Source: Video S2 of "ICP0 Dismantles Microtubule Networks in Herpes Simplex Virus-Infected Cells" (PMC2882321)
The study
The authors built herpes simplex virus 1 (HSV-1) recombinants expressing GFP-tagged ICP0, a viral RING-finger E3 ubiquitin ligase, and used live and fixed imaging of infected Vero cells to follow where the protein goes and what it does there.

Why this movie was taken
To follow the protein live in single cells. Vero cells were infected with HSV-1 0+GFP105 (5 pfu per cell), in which GFP is inserted between amino acids 104 and 105 of otherwise full-length ICP0. Cycloheximide, present from 0.5 h before to 10 h after inoculation, blocked translation; cells were then released into drug-free medium so the protein was made synchronously. The field was chosen at 4.0 h post-release because tagged ICP0 was in linear cytoplasmic structures. Green is GFP-tagged ICP0; nothing else is labelled. Single panel, widefield fluorescence, 37 °C. Stated: one image per 30 s, 4.0 to 4.5 h post-release (30 min); the file has 91 frames, more than this implies, so time per frame is uncertain. No printed clock or scale bar.

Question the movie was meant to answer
What happens over time to the linear cytoplasmic structures containing GFP-tagged ICP0, if anything?

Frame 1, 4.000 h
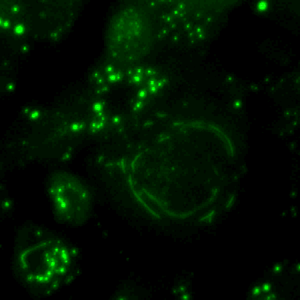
ICP0 is an immediate-early HSV-1 protein. Its RING finger recruits ubiquitin-conjugating enzymes, so target proteins are tagged, often for the proteasome. In other work it first sits in the nucleus, where it disperses PML bodies and relieves repression of the viral genome, and later moves to the cytoplasm, a move that needs the RING (PMC2861674). During a cycloheximide block immediate-early transcripts typically build up, so release lets infected cells make GFP-tagged ICP0 almost in step. The movie asks whether the cytoplasmic lines it forms last, move or break down.

At 4 h these Vero cells already differ. The large central cell holds ICP0 in long, smooth arcs and a few short rods that enclose a broad perinuclear area, one half of it hazy and the other half dim and probably nuclear. Such curvature suggests ICP0 coating or bundling a cytoskeletal scaffold. No scaffold is labelled, but in the same study's movie of RING-deleted ICP0, similar perinuclear arcs break into beads under nocodazole, so microtubules are the likeliest one. The neighbour above it carries bright cytoplasmic puncta around a dark area, while an oval body farther up, probably a nucleus, has diffuse ICP0 with fine specks. One small, compact cell has both a curved filament and crowded puncta. That mix could mean lines convert to puncta, or that the two form independently; a single frame cannot give the order.

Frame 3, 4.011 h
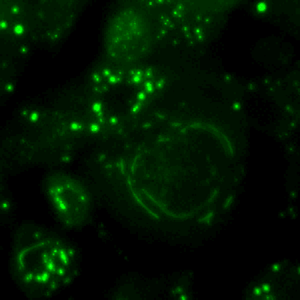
ICP0 puncta are gathering together within about a minute, while the long arcs hold. In the cell above the central one, a loose group of small puncta beside the cleared area first tightens, then becomes one compact bright body that still looks slightly lobed. That fits clustering, perhaps followed by fusion. Condensate-like bodies could coalesce this way, as could cargo drawn together along the cytoskeleton; overlap in depth could also mimic it in widefield. Several puncta in the small compact cell also draw closer. Because these bodies brighten by joining, their growth need not mean new ICP0 synthesis.

In the central cell, the major arcs keep their course and most of their length, so their ICP0 is held in a fairly stable assembly on this timescale. The thin rod pointing outward beside the left arc is the exception: it shortens to a small spot. This could be early shortening or a tilt out of focus, and it is too little to show that lines become puncta.

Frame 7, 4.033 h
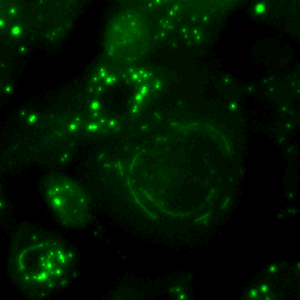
ICP0 puncta merge in one cell and come apart in another, while the long arcs persist. In the oval ICP0-containing body beside the central cell, a streak of touching puncta contracts, becomes two-lobed, then rounds into a single bright body in just over a minute. Touching, shortening and rounding suggest liquid-like fusion better than simple crowding, although rotation or overlap in depth could still mimic it.

In the cell above, a compact, lobed body instead opens into a short row of touching spots, so some clusters are only loosely held. Small puncta nearby change partners within about half a minute, probably through cytoskeletal transport or local jostling.

In the central cell, short rods tilt but stay rods, and a forked piece near the lower arc keeps its fork while its short side arm fades, so the arm is losing ICP0 first. The upper arc looks thinner and patchier near its top, an early sign that ICP0 cover is uneven, though defocus could contribute. No line is seen becoming a punctum, so the puncta can grow without visible conversion of lines.

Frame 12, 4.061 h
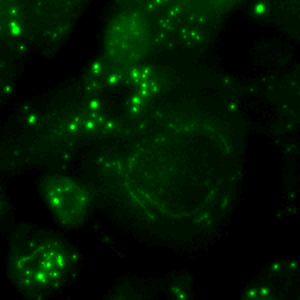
The long ICP0 lines are starting to lose continuity. In the central cell, the crown of the upper arc and the upper left arc dim and turn into rows of faint beads over about a minute and a half, while the outer limb of the upper arc is still a continuous streak. The rod outside the left arc shortens into a spotty remnant, and the side arm of the forked piece is now a separate dot. The lower arcs thin but stay mostly continuous. Puncta in neighbouring cells remain bright and sharp, so general bleaching or focus loss is a poor explanation. Breakage that starts at separate points along a line suits a scaffold failing piecemeal or an ICP0 coat drawing into beads.

In the small compact cell, the curved filament holds its C shape, then within about a minute flattens into a wavy line, so it is flexible and probably lost an anchor or was pushed.

Puncta keep fusing: beside the cleared area, a pair and a short streak each round into one body. The touching row opposite separates into distinct spots. The beads in the central cell are far dimmer than these puncta, so the lines do not visibly feed the large bodies.

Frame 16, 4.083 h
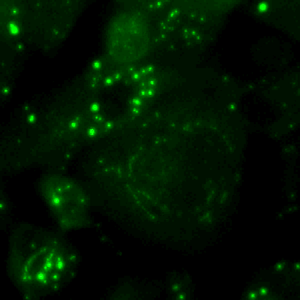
The ICP0 lines in the central cell are now breaking up along most of their length. The lower arc, the last long continuous one, fades over about a minute and leaves a gap. The outer left line persists as a beaded row, and the upper arc is reduced to scattered dots. Their ridge-like signal is down to less than half of its 4.0 h value. Meanwhile diffuse ICP0 in the cytoplasm just outside the upper arc has brightened by about a fifth over the last three minutes, more than in the neighbours, so some ICP0 is probably dispersing from a failing scaffold; degradation could take a share. In the same study, lines of ICP0 lacking its RING last through a 30-minute movie, which suggests that breakdown needs the RING, and so perhaps ubiquitin ligase activity.

In the small compact cell, the wavy filament bows back into an arc and becomes beaded. This recoil weakens my suggestion that it lost an anchor: it may still be tethered and under changing force.

In the cell above, one pair of puncta fuses, but a large body and its small companion touch, then separate, so contact need not mean fusion.

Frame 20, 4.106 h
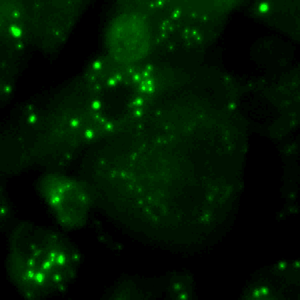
The ICP0 lines are now giving way to separate small puncta, in two cells. In the small compact cell, the curved filament keeps its arc for about half a minute, then shortens into pieces and is gone within about another minute. Discrete puncta lie along its former course, and one near its lower end looks brighter than the spots there before. In the central cell, the left arc and the line below it likewise break into rows of distinct dots.

This is the best evidence so far for lines becoming puncta, and it tempers my earlier emphasis on dispersal or degradation: some ICP0 is retained as beads. A dismantling scaffold could leave such remnants, or a fluid ICP0 coat could bead up by itself; the unlabelled scaffold leaves this open, and puncta drifting into place could contribute.

In the cell above, a bright body absorbs its small companion and rounds up, another likely fusion, while a nearby touching pair separates into two spots.

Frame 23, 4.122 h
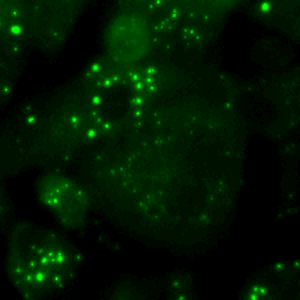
The ICP0 lines do not re-form; their remnants persist as separate dots while the disassembly finishes. In the central cell, the last short streak on the left side of the old arc is still rod-like at first, then within about a minute breaks into a few faint dots. In the small compact cell, distinct puncta stay strung along the former filament's course. They probably remain attached to some residual scaffold, or simply have not yet diffused apart. The brighter punctum I noted at its lower end now resolves into two spots, so its brightness partly reflected crowding rather than growth.

The central cell's dots stay dim and do not gather into bodies like those next door, so the large puncta need not come from lines.

In the cell above, a small punctum beside the cleared area disappears into its neighbour, probably by fusion, while a bright body farther out gains a faint companion, either shed from it or emerging from overlap.

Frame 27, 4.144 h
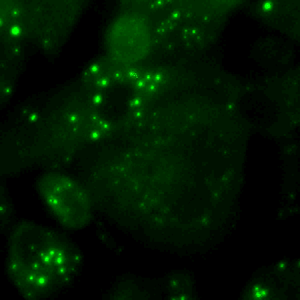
The ICP0 lines stay gone, and what remains of them is still fading. In the central cell the dots left along the former arcs become fewer and fainter, and none fuse into bright bodies. Their ICP0 is probably dispersing, or being degraded; dots drifting out of focus would look similar. In the small compact cell, bright puncta persist and shuffle around one another but build no new filament, so the disassembly looks one-way over these minutes.

The bright puncta are a longer-lived but mobile pool. In the cell above, a touching pair beside the cleared area becomes one body within about 20 seconds, probably by fusion, then shifts outward from its neighbour. Across the cleared area, a small punctum closes on a larger one, touches it and stays distinct, again showing that contact alone does not ensure fusion. One body near the top looks speckled only in the latest frame, too brief to call fragmentation.

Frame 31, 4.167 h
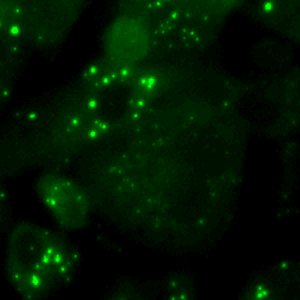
ICP0 puncta are now coarsening by gathering and joining, with no lines involved. In the cell above, four separate puncta beside the cleared area draw together over about a minute. Within the last 20 seconds, three of them pull into one bright, still-lobed body with the fourth close beside it. Slow approach followed by sudden contact suggests that transport or shared confinement brings them together and adhesion or fusion then takes over; without rounding, full fusion is unproven. In the small compact cell, two lower puncta likewise close in and become one brighter, slightly uneven body.

Joining remains selective: a touching pair across the cleared area separates, and three small puncta line up without merging. The body that looked speckled was smooth and round in the very next frame, so it had not fragmented.

Not all ICP0 is gathering. In the oval, probably nuclear body above, the fine specks seen at 4.0 h have faded step by step and are now almost gone, while its diffuse ICP0 is about a quarter brighter. Specks there are probably dissolving into the nucleoplasm, and bleaching cannot make the body brighter.

In the central cell, the dim remnants briefly align and then clump faintly, but rebuild no line.

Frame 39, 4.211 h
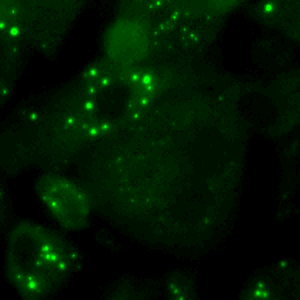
ICP0 puncta continue to coarsen, but only some contacts end in fusion. In the cell above the central one, the cluster beside the cleared area pulls its left member into the main body. That body elongates, then rounds within about 20 seconds, completing the fusion I left open. A small satellite stays separate below it. On the lower edge, two of the three aligned puncta become one, so their failure to merge was only a delay. Another small punctum appears to pass across a larger one and continue along the edge, suggesting transport or overlap in depth.

In the small compact cell, the lower joined body shows a distinct small companion again, so that joining was partial or apparent.

In the central cell, the line remnants become fewer and fainter while neighbouring puncta stay bright. This fits continued dispersal or degradation, though focus drift could contribute. No filament returns, and the visible coarsening draws on puncta already present.

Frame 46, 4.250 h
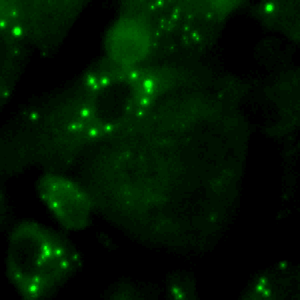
ICP0 puncta are now changing partners more than fusing, so coarsening has slowed over these two minutes or so. Beside the cleared area in the cell above the central one, a small punctum drifts steadily away from a large body and toward two others, while the large body moves the opposite way. The small one ends up between its new neighbours, close or touching but still distinct. These opposed, steady movements rule out a simple shift of the whole cell. They fit puncta carried or tethered separately, perhaps on microtubules, though local cytoplasmic flow is possible. The largest body and its small satellite also come into contact without merging.

In the small compact cell, a side-by-side pair splits: one punctum moves away, and the other appears to join the row beside it. Binding between bodies is therefore probably weak and reversible until fusion occurs.

In the central cell, the line remnants are now mostly faint haze with a few dots. No filament returns, which still fits dispersal or degradation, though defocus could add to the blur.

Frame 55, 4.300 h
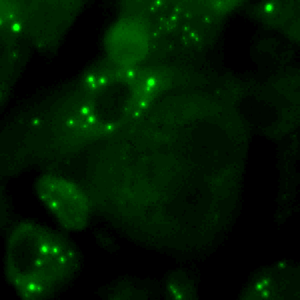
ICP0 puncta go on joining selectively over these three minutes, so the slowdown I noted was not an end to coarsening. In the small compact cell, the crowded spots beside its dark area draw up into one round, bright body while another stays separate below. This is probable fusion, since the merged body rounds up.

In the cell above the central one, a bright punctum moves steadily toward a larger one over about two minutes, touches it, then eases slightly apart by the end without merging. A fainter punctum leaves its partner and moves in toward this pair. Such directed approach fits transport or shared tethering, perhaps along microtubules. Contact with no fusion again suggests weak adhesion, or a barrier such as a membrane or firm surface if these bodies have one.

In the central cell, almost all the discrete line remnants are gone, leaving diffuse cytoplasmic ICP0. Two dark ovals now stand out side by side in this haze, within the area the arcs once enclosed. They are probably two nuclei, or lobes of one, that exclude ICP0. Because their outlines have become clearer, not blurrier, defocus is a poor reason for the loss of the dots, and dispersal into the cytoplasm is likelier than storage in puncta.

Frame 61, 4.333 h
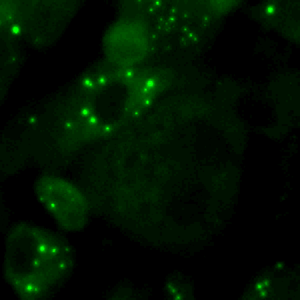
ICP0 puncta keep coarsening, here by a larger body absorbing a small one. In the cell above the central one, a faint punctum below the bright pair closes on its nearer member, touches it within about 20 seconds and disappears into it by about 40. The recipient gains roughly a tenth in signal, and the small spot does not reappear, so fusion is likelier than passing overlap. The two bright bodies stay close but separate, so proximity alone is not enough.

Contacts elsewhere remain reversible. The largest body's satellite eases away while the punctum below moves up toward them, and another satellite swings around its partner but stays distinct. That fits weak adhesion or a shared flexible tether, with transport supplying movement. In the small compact cell, one punctum moves away from its neighbours.

The central cell keeps only diffuse ICP0 around its two dark ovals, with no line re-forming over two minutes, so disassembly still looks one-way. It looks darker in the latest frame, but diffuse ICP0 in every cell dips together there, so this is a change in image level and not a loss of ICP0.

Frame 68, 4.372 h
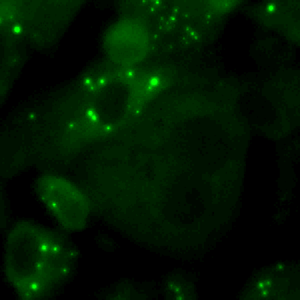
ICP0 puncta show the clearest capture-and-fusion event yet. In the cell above the central one, a punctum creeps up toward the largest body for about a minute, lengthens beside that body's satellite, then vanishes within the next 20 seconds as the large body becomes visibly bigger. The satellite is still there, now fainter and pressed against the body. Slow approach followed by abrupt uptake again suggests transport or tethering first, then rapid fusion once surfaces join.

Across the cleared area, the two bright bodies that had stayed apart draw together until they touch, but remain two-lobed, so fusion is unproven. Nearby, a touching satellite pulls away from its partner and stays distinct. In the small compact cell, the lowest body loses its close companion and looks round, probably by merging.

In the central cell, the haze evens out without new dots or lines and is not obviously dimmer. That favours dispersal of line-derived ICP0 into a diffuse pool, though defocus remains possible.

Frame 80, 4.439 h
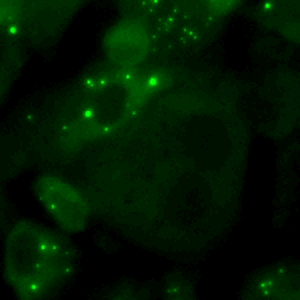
ICP0 puncta are joining and shrinking at the same time. In the cell above the central one, the touching bright pair swings around and tightens over about 40 seconds, then becomes one round body, larger than either partner, within the next 40. It stays round for more than two and a half minutes, making passing overlap unlikely. Rapid rounding fits fluid, condensate-like bodies, though membrane-bound bodies could also fuse this way. Across the cleared area, the largest body's long-lived satellite presses closer, then vanishes into it within about 40 seconds. The large body does not grow when this happens, so the satellite may have fused or may have dissolved at its surface.

Both large bodies then lose about a fifth of their bright area, while diffuse ICP0 thickens in the surrounding cytoplasm and even the cleared area, probably a nucleus, lightens. ICP0 is therefore probably leaving the puncta for a soluble pool; bleaching alone would not brighten the cytoplasm.

Not every contact matures: the upper satellite draws nearer its partner but remains distinct. A lone punctum moves outward, then partly returns, as might be expected of reversible transport or tethering.

The puncta in the small compact cell stay separate, and the central cell keeps only diffuse ICP0. No line re-forms, so fusion continues after the linear structures have gone.

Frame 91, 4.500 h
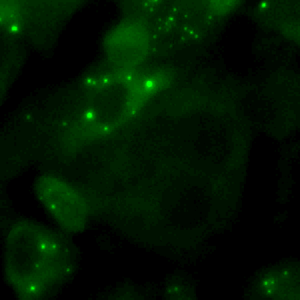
The ICP0 system has settled into a few rounded puncta and a larger diffuse pool, with no clear fusion over this last interval. In the cell above the central one, the two large bodies stay round and single, which strengthens the case for true fusion over passing overlap. The upper satellite swings around its partner and ends slightly farther off, still distinct, so that contact never matured while we watched. The lone outer punctum grows fainter, probably by losing ICP0 to the cytoplasm, though drift out of focus is possible.

The central cell rebuilds no line, and its diffuse ICP0 is slightly dimmer, mostly on the side away from its two dark ovals. Slow degradation or a shift of the cell could explain this; the oval ICP0-containing body above keeps its brightness, so bleaching alone does not.

Over the movie, the lines were transient: they beaded, broke up and did not return, and the cytoplasm outside the old arcs roughly doubled in diffuse ICP0. In the cell above, distinct puncta fell from almost thirty to about eight. Joining explains part of that, but the puncta also lost much of their signal as diffuse ICP0 rose, so dissolution counts as well. Why the lines failed, and whether a scaffold collapsed, cannot be settled with ICP0 alone labelled.

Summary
ICP0 in these Vero cells sits in three pools: cytoplasmic lines, puncta and diffuse protein. Over the movie it shifts from the first two into the third. At 4.000 h the central cell's lines curve around a broad perinuclear area, as if following a cytoskeletal scaffold, probably microtubule bundles. They lose continuity by 4.061 h, are beaded and broken by 4.083 h, and are scattered dots by 4.167 h. By 4.300 h those dots have given way to cytoplasmic haze in which two dark ovals, probably nuclei, stand out. Diffuse ICP0 outside the old arcs roughly doubles, so much of the line ICP0 probably dispersed. The small compact cell's filament goes by about 4.106 h, with puncta along its former course.

Bright puncta elsewhere move, touch, sometimes separate and sometimes fuse into round bodies, with clear fusions up to about 4.40 h. They also dissolve: in the cell above, puncta fall from almost thirty to about eight and lose much of their signal, while its diffuse ICP0 about doubles. Specks in the oval, probably nuclear, body fade by about 4.17 h as its diffuse ICP0 rises. Known from other work, ICP0 is a ubiquitin ligase; it may act on its own scaffold here, but that is a guess.

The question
The movie answers partly. What happens is clear: the linear structures are transient. They are continuous at 4.000 h, beaded and fragmented at 4.083 h, dots at 4.167 h and gone at 4.300 h, and they have not re-formed by 4.500 h. Two cells show this, although the small cell offers just one filament. Disassembly takes roughly 5 to 10 minutes at 20 s per frame, or half as long again if frames are 30 s apart. Where the ICP0 goes is partly clear: some passes through dots, and the rising haze favours dispersal, with degradation of a share still possible. Defocus explains little, because the nuclear outlines get sharper. This movie alone does not say why the lines fail, but two others from the study help. Lines of ICP0 lacking its RING keep their full extent for 30 minutes at the same stage, so breakdown probably needs the RING. When nocodazole is added to such cells, lines in several of them break into beads and round bodies, so the lines probably depend on microtubules.

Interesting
1. Lines break within minutes of imaging starting, in two cells. ICP0's ligase activity could be dismantling its microtubule scaffold or releasing ICP0 from it. The stable RING-deleted lines make light or temperature an unlikely sole trigger, though that protein is also much brighter and the match is not exact. Confidence is moderate on RING dependence and low on target. Test with labelled tubulin, a point mutant of the RING and a proteasome inhibitor.

2. Puncta fuse and round up, yet some touch for minutes without merging, and many fade as diffuse ICP0 rises. An isolated bright body halves in signal without any contact, so fading is not only fusion, and rising diffuse signal argues against bleaching alone. They may be condensates exchanging with a soluble pool, or membrane-bound bodies. Fusion is fairly sure, their nature is not. Test with FRAP, membrane markers and electron microscopy; photoconvertible ICP0 would separate release from new synthesis.

3. Despite synchronised release, some cells keep ICP0 in a probable nucleus while others exclude it from one. In other work ICP0 is nuclear first and cytoplasmic later, and the RING affects that move (PMC2861674), so cells may differ in infection stage or genome number. The difference is clear, the cause uncertain. Test with a DNA stain, PML labelling and varied viral dose.

